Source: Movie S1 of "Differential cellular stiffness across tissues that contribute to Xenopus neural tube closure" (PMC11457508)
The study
The authors use atomic force microscopy (AFM) to measure the stiffness of the neural plate and neighbouring tissues in Xenopus laevis embryos during the period of neural tube formation.

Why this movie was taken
It records one of the embryos measured repeatedly over time. The embryo, with its vitelline membrane removed, is held in low-melting-point agarose in a dish, with excess gel cleared from over the neural plate. The neural plate is indented with a 20-µm bead on a tipless AFM cantilever (350 µm long, 32.5 µm wide), under an upright macro zoom microscope. No drug treatment or injection is described for this embryo, and no fluorescent marker is mentioned. Single panel, dorsal view, anterior to the left. Elapsed minutes are printed at top right: 12 min in the first frame, 160 min in the last, 15 frames, so about 10-11 min apart on average. In the paper, 0 and 150 min correspond approximately to stages 13 and 16. No scale bar is visible in the frames supplied. Stiffness values are not displayed in them.

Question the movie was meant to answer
When the same embryo is indented repeatedly, how does the stiffness of its neural plate behave over time, and what does the dorsal surface look like meanwhile?

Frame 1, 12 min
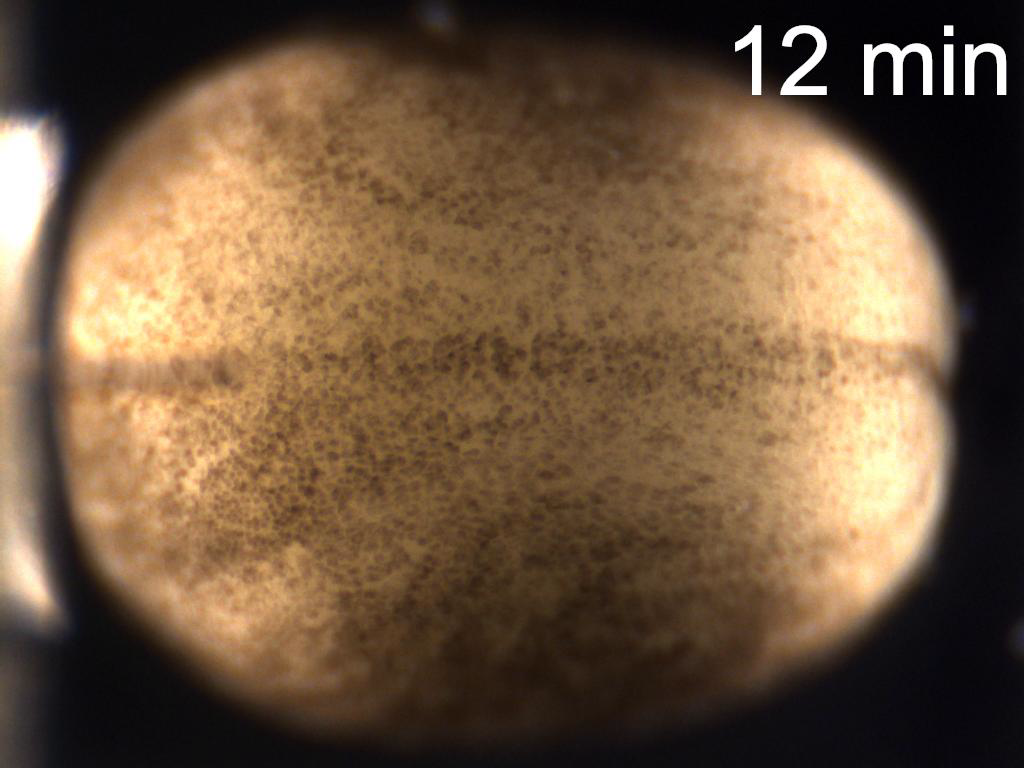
The neural plate of this embryo is still an open, nearly flat sheet at about stage 13, early in neurulation. It spans the dorsal surface from the future brain to the posterior end, where a midline notch probably marks the closing blastopore. In *Xenopus*, the plate has a superficial epithelium over deep neural cells, with notochord and somitic mesoderm beneath and prospective epidermis alongside. Other work shows that deep cells intercalate toward the midline, narrowing and lengthening the plate, while actomyosin shrinks the apical faces of superficial cells to help bend it.

Maternal melanin supplies the contrast here. Darkly pigmented superficial cells form a broken line along the midline and a dense patch on one side of the anterior plate. Apical constriction concentrates pigment, so some of these cells may already be constricting, but uneven inherited pigment could look the same. No raised, converging folds or deep groove are evident yet.

The cantilever reaches over the anterior end, with its tip at the midline of the anterior plate. Its bead will press the tissue, and the resistance reports the combined stiffness of cell cortex, junctions and perhaps underlying layers. Repeating this asks whether the plate stiffens as it shapes itself; one image cannot show that.

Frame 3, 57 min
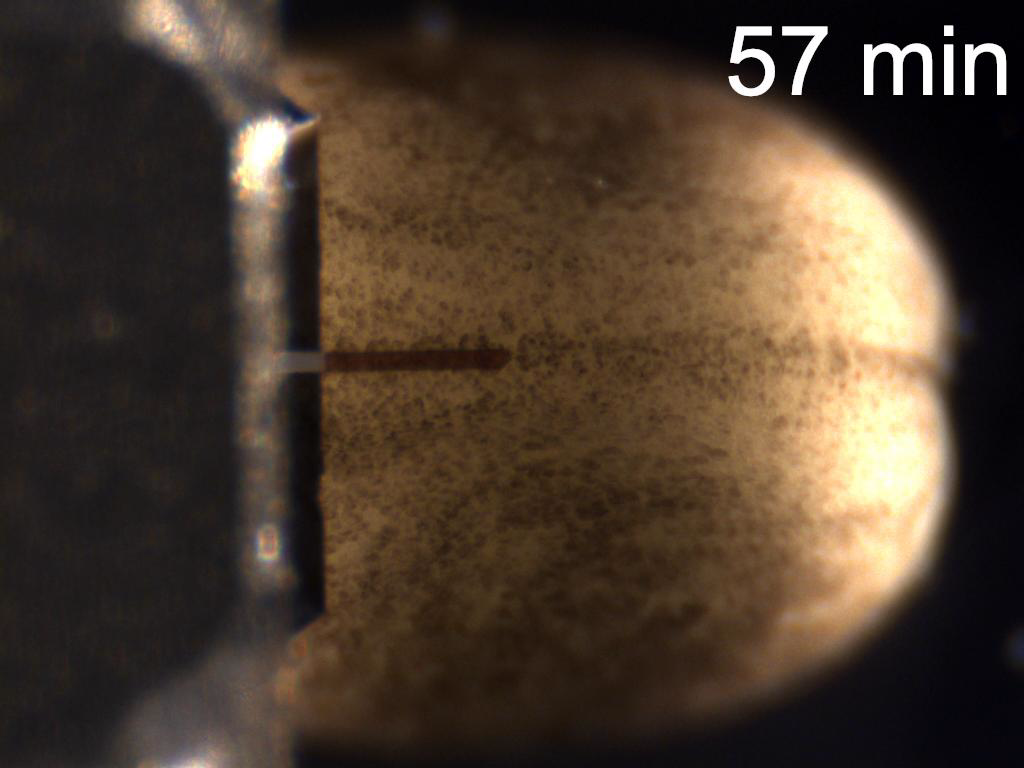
The neural plate is narrowing toward its midline and lengthening along the body axis while staying open. Pigmented cells on the two flanks of the trunk have approached each other from both sides while the posterior notch stayed in place, so their separation has fallen by about a fifth, from roughly 410 to 335 µm judged against the cantilever's width. Movement from both sides cannot be simple drift or roll. Over the same 45 min, cells along the trunk midline have spread apart lengthwise by about 9%, those in front moving forward and those behind moving backward.

Narrowing with lengthening is the mark of convergent extension, probably driven by mediolateral intercalation of deep neural cells and the underlying notochord, which would carry the superficial cells along. Flanking epidermis moves inward too; an epidermal push has been proposed, but cell tracking in other *Xenopus* embryos found that movement passive (PMC9340557). No folds meet and no deep groove has formed.

The bead now tests the midline about halfway along the plate, so tissue stiffness there may differ from the anterior site because of position as well as age. The cantilever holder hides the anterior plate.

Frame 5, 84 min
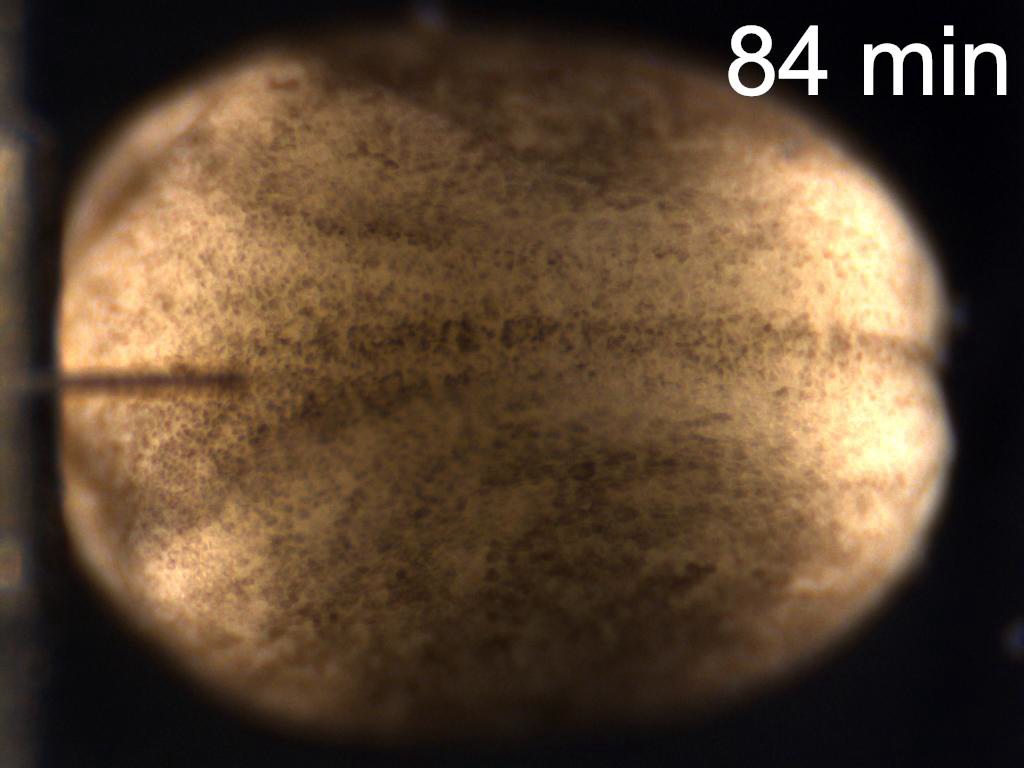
The trunk neural plate keeps narrowing and lengthening at a steady pace while remaining open. Pigmented cells on the two flanks are about 16% closer to each other than at 57 min (roughly 335 to 280 µm), and cells along the midline have spread about 5% farther apart lengthwise. One flank appears to do most of the moving, but the midline row and posterior notch shift the same way, so the embryo has also rolled slightly; measured from the midline row, both sides converge about equally. Deep-cell intercalation fits this steady pace better than abrupt bending, but these surface views cannot show the deep cells.

Withdrawal of the holder reveals the anterior plate, which is broader than the trunk plate and lies about 60-75 µm farther forward than at 12 min. In other *Xenopus* embryos the elongating posterior plate pushes the anterior plate forward (PMC9340557), which would explain this. Curved, shaded bands near its front edge may be the early anterior folds, although this part is out of focus. No deep midline groove has formed, and no folds meet.

The superficial cells at the mid-plate test site form an intact pigmented row with no visible dent. The bead is back over the anterior plate near the midline, allowing an age comparison with the 12 min site.

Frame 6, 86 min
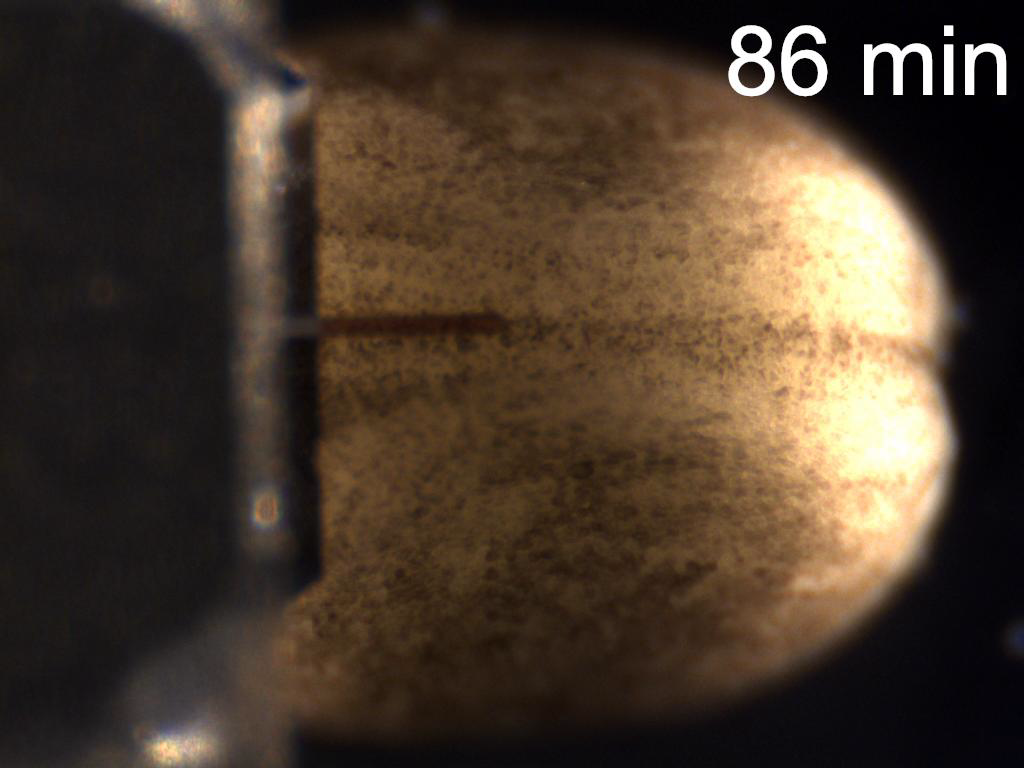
The neural plate shows no measurable shape change over these two minutes. Pigmented rows flanking the trunk midline and the posterior notch keep their positions, and the plate remains open without a deep groove. That fits convergence driven by gradual cell rearrangement, which would move the tissue too little to see in so short a time. The holder again hides the anterior plate, so nothing can be said about folding there.

The bead has moved from the anterior plate to the midline row of pigmented superficial cells about halfway along. Because the embryo has barely aged, a stiffness difference between these two sites would mainly reflect regional properties, such as cortical tension or the support of underlying notochord. Comparing this site with the similar one at 57 min instead tests change with age. Neighbouring cells are not visibly dragged or puckered, so any deformation is probably small and local, although the cantilever covers the contact itself.

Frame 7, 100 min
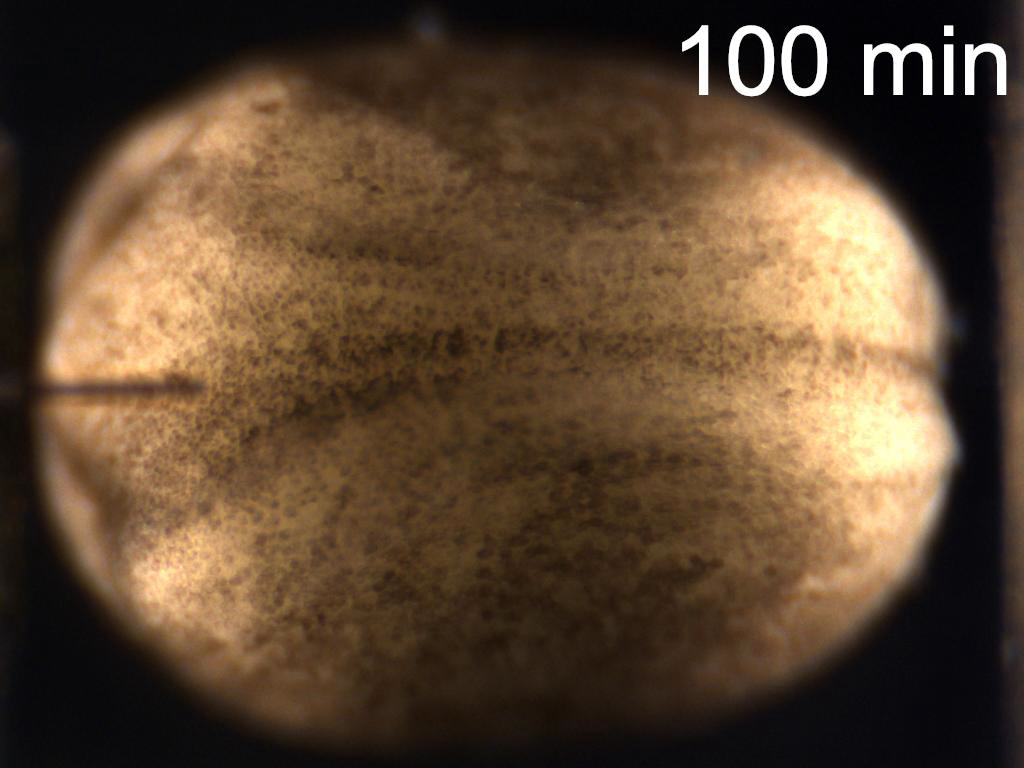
The trunk neural plate goes on converging and extending over these 14-16 minutes, with no pause. Pigmented cells on the two flanks are about 12% closer together than at 86 min (roughly 280 to 250 µm), and the midline has lengthened by about 3%. The midline row, one flank and the posterior notch all shift the same way, so the embryo has rolled slightly, but the distance between the flanks shrinks regardless of roll, and both flanks have closed on the midline row.

On one flank, a crisp line separates pale tissue from darker, blurrier tissue. It lies more than 100 µm lateral to the pigmented row that bounds the plate, so it is probably not the neural fold; an epidermal boundary or the rim of the gel is possible.

With the holder withdrawn, the anterior plate remains broad. Shaded furrows flank its front edge, supporting the early anterior folds suspected at 84 min, and a darker oblique band now marks one side of the plate where trunk meets brain. Superficial cells there form a continuous mosaic of small pigmented spots. No deep midline groove has formed.

The bead is back over the anterior plate near the midline, giving another age comparison with the 12 and 84 min sites. Neither test site shows an obvious lasting dent or wound.

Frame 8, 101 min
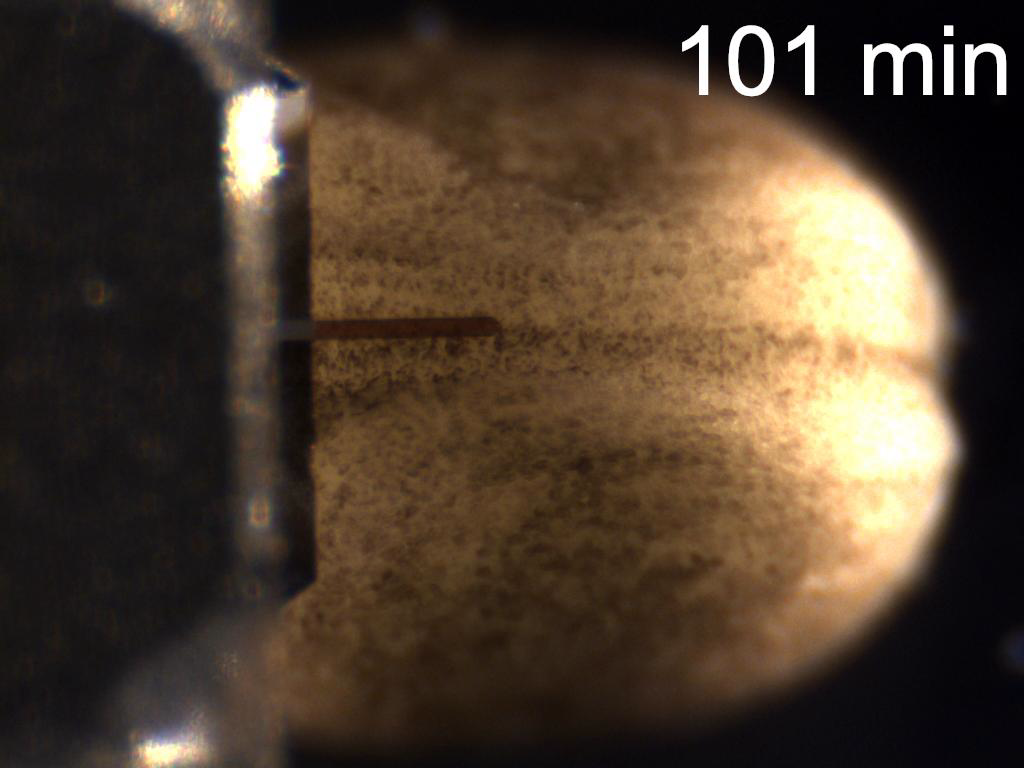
The neural plate does not visibly change shape in this minute. The midline row, the flanking pigmented rows and the posterior notch keep their positions, and the trunk plate remains open without a deep groove. This is expected if slow cell rearrangement drives convergence, and it shows that moving the probe does not noticeably displace the embryo.

The crisp line on one flank persists although the holder has altered the lighting, which favours a real edge in the tissue or in the gel against it. It still lies well lateral to the plate's pigmented border, so it says little about fold formation.

The bead now tests superficial cells at the edge of the midline row, about halfway along the plate. With the anterior test a minute earlier, this gives a regional comparison at nearly one age; with the 57 and 86 min tests, it extends the mid-plate time series. Neighbouring cells show no obvious puckering or wound, so the epithelium still appears intact.

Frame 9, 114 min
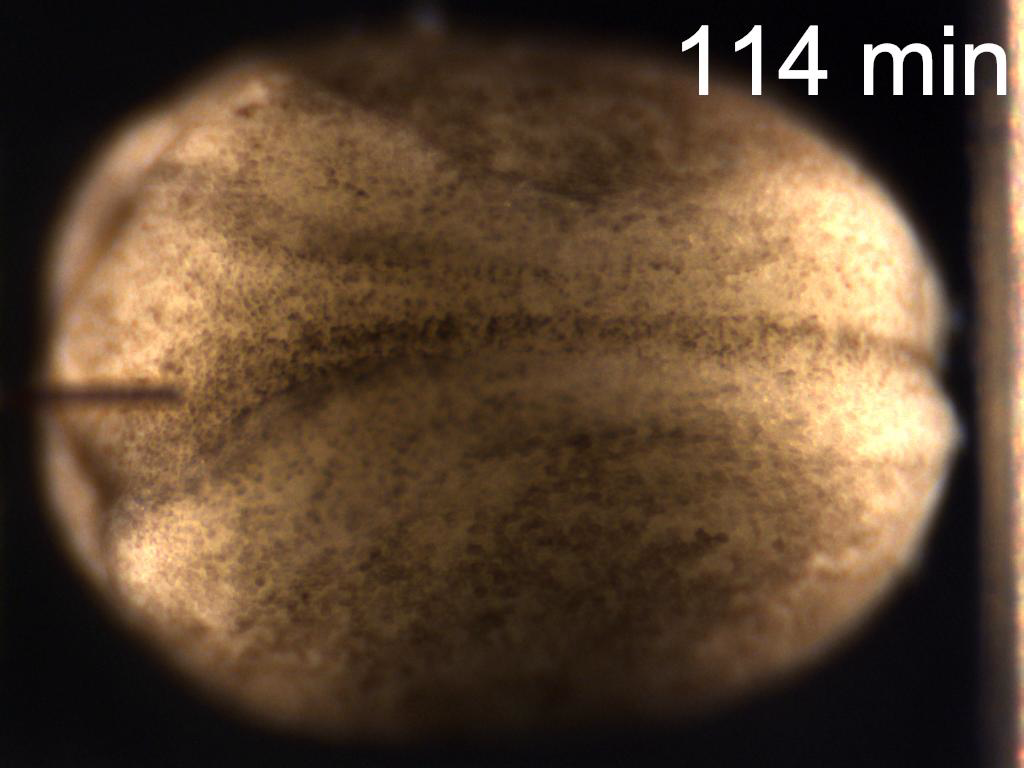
The neural plate is taking on relief while it continues to converge. Pigmented cells on the two flanks of the trunk are about 13% closer together than at 101 min (roughly 245 to 215 µm), and the midline is about 2% longer. The midline row, both flanks and the posterior notch also drift the same way, which suggests a slight roll, but roll alone would not bring the flanks closer to each other or to the midline row.

The midline row looks darker against its neighbours and more compact along the trunk. It looked alike with and without the holder at 100 and 101 min, so lighting explains little of this. Pigmented cells packed together by convergence, apical constriction concentrating melanin, or a shallow groove could each produce it; the surface view cannot separate them.

Where trunk meets brain, pigment-rich plate cells now end at a crisp, shaded oblique edge on one side, probably the inner slope of a rising neural fold. Furrows still bound the front of the broad anterior plate, but no folds meet. The bead is back over the anterior plate, where the epithelium remains continuous, and the mid-plate cells tested at 101 min show no lasting dent.

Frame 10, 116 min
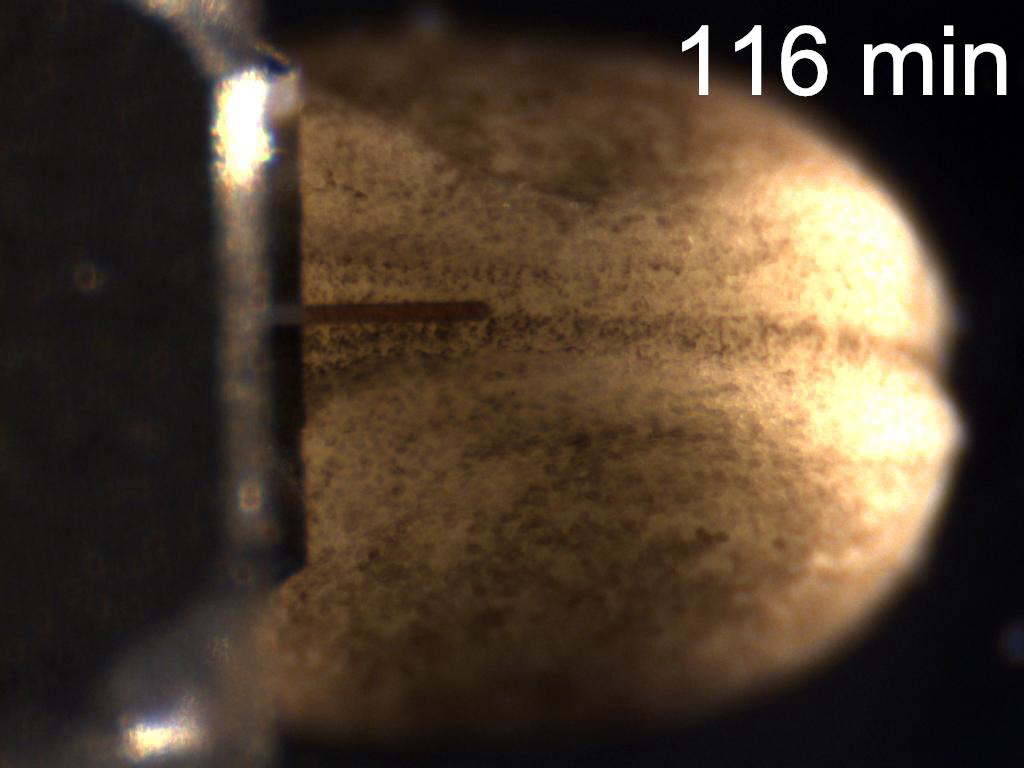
The neural plate does not measurably change shape in these two minutes. The midline row, the flanking pigmented rows and the posterior notch stay in place, and the trunk plate remains open, as expected if slow cell rearrangement drives convergence.

The holder's return brightens the exposed trunk as a whole, but the midline row stays just as dark relative to the cells beside it as at 114 min. Its darkening is therefore a property of the tissue, such as packed pigmented cells, constricted apices or a shallow groove, and is not just an effect of lighting. A shaded edge beside the midline also persists where the trunk meets the hidden anterior plate, supporting real relief there.

The bead now tests cells at the edge of the midline row, about halfway along the plate, pairing with the anterior test at nearly the same age and extending the mid-plate series. Neighbouring cells show no obvious puckering or wound, so the epithelium appears to tolerate repeated loading.

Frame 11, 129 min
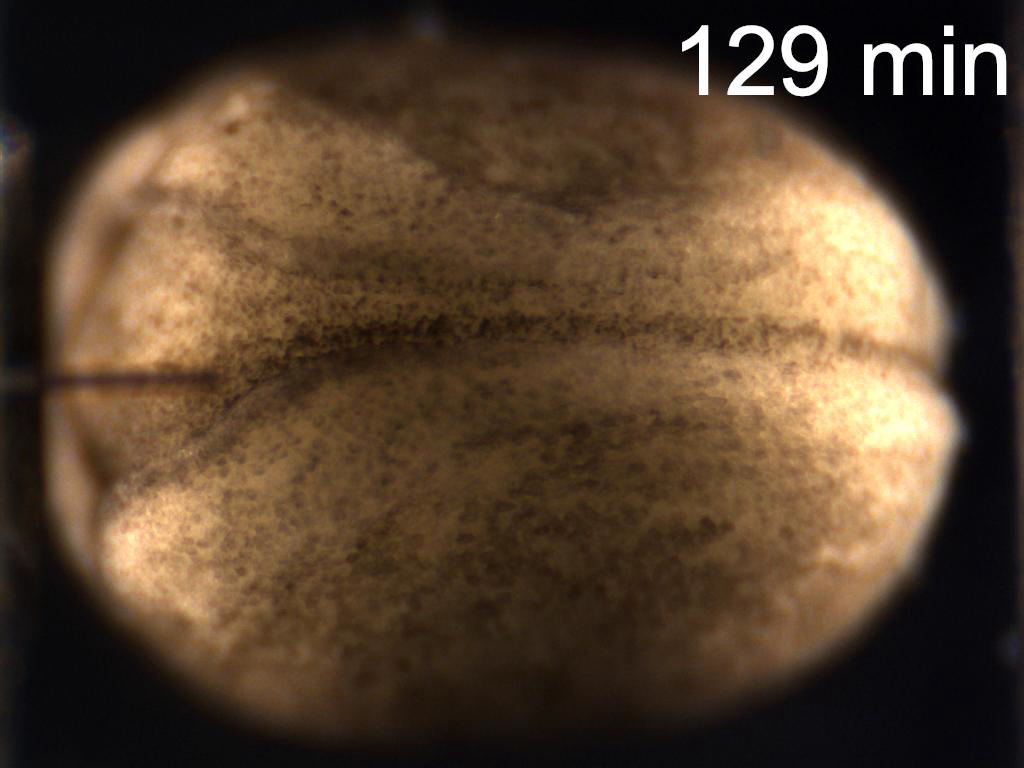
The neural plate is narrowing as its folds rise, while remaining open. Since 116 min pigmented cells on the two flanks of the trunk have come about 16% closer together (roughly 210 to 180 µm) with the posterior notch almost in place, and the midline has lengthened by only about 2%. Convergent extension of deep neural cells and the underlying mesoderm probably still contributes, but narrowing now outpaces lengthening more than before, so inward movement of the folds themselves probably adds to it.

The uncovered anterior plate has a keyhole-like outline. On one flank, a shaded ridge sweeps from the anterior furrow back toward the trunk midline, probably the inner slope of a neural fold, and a fainter pigmented row splays along the other. Tissue on the two sides of the anterior plate has also moved inward since 114 min, faster than in earlier intervals.

The midline row is darker and narrower again relative to its neighbours, consistent with its pigmented cells being packed, constricting or sinking into a groove.

The bead is again over the anterior plate near the midline, extending that age series. The mid-plate cells tested at 116 min show no lasting dent.

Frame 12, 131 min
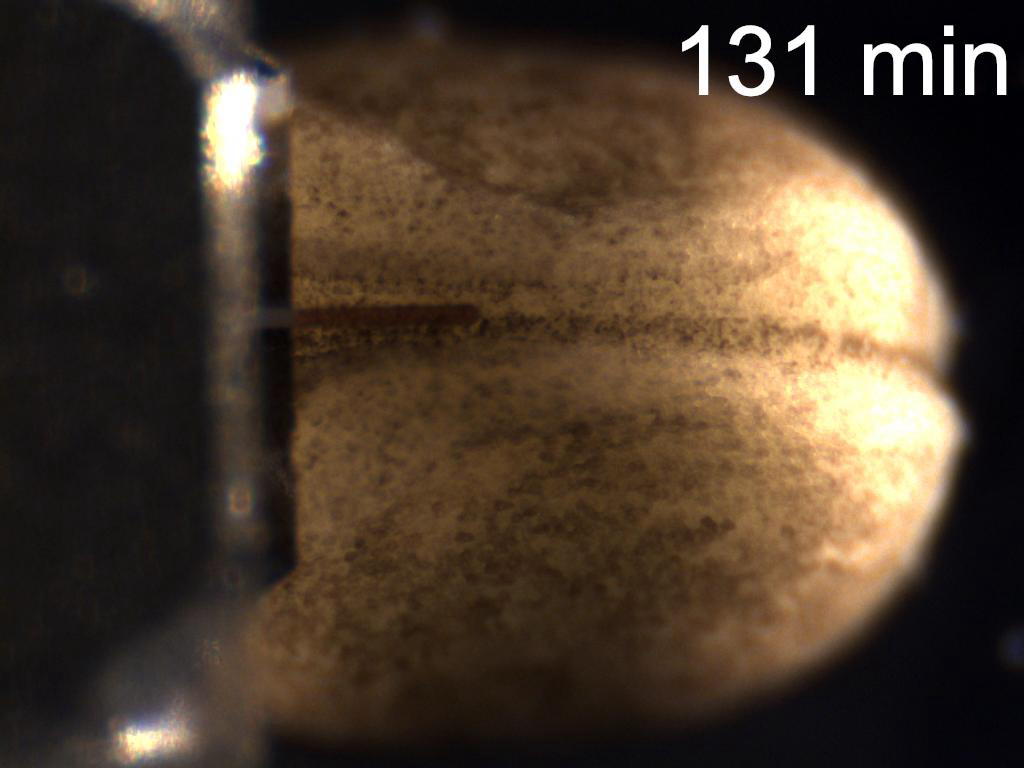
The neural plate does not measurably change shape in these two minutes: the flanking pigmented rows, the midline row and the posterior notch all hold position. The narrowing seen at 129 min is therefore too slow to register here, as expected if it depends on gradual cell rearrangement and bending.

The shaded slope beside the midline, where the trunk meets the now hidden anterior plate, persists under the holder's altered lighting, and the midline row is as dark relative to its neighbours as before. This favours real relief, probably the inner side of a rising neural fold, with the row's pigmented cells packed, constricted or slightly sunken beside it.

The bead has moved to superficial cells at the edge of the midline row, about halfway along the plate. This pairs with the anterior test at nearly the same age and extends the mid-plate series. As folds rise, resistance here could include tension across a bending sheet as well as local cell stiffness. Neighbouring cells show no puckering or wound.

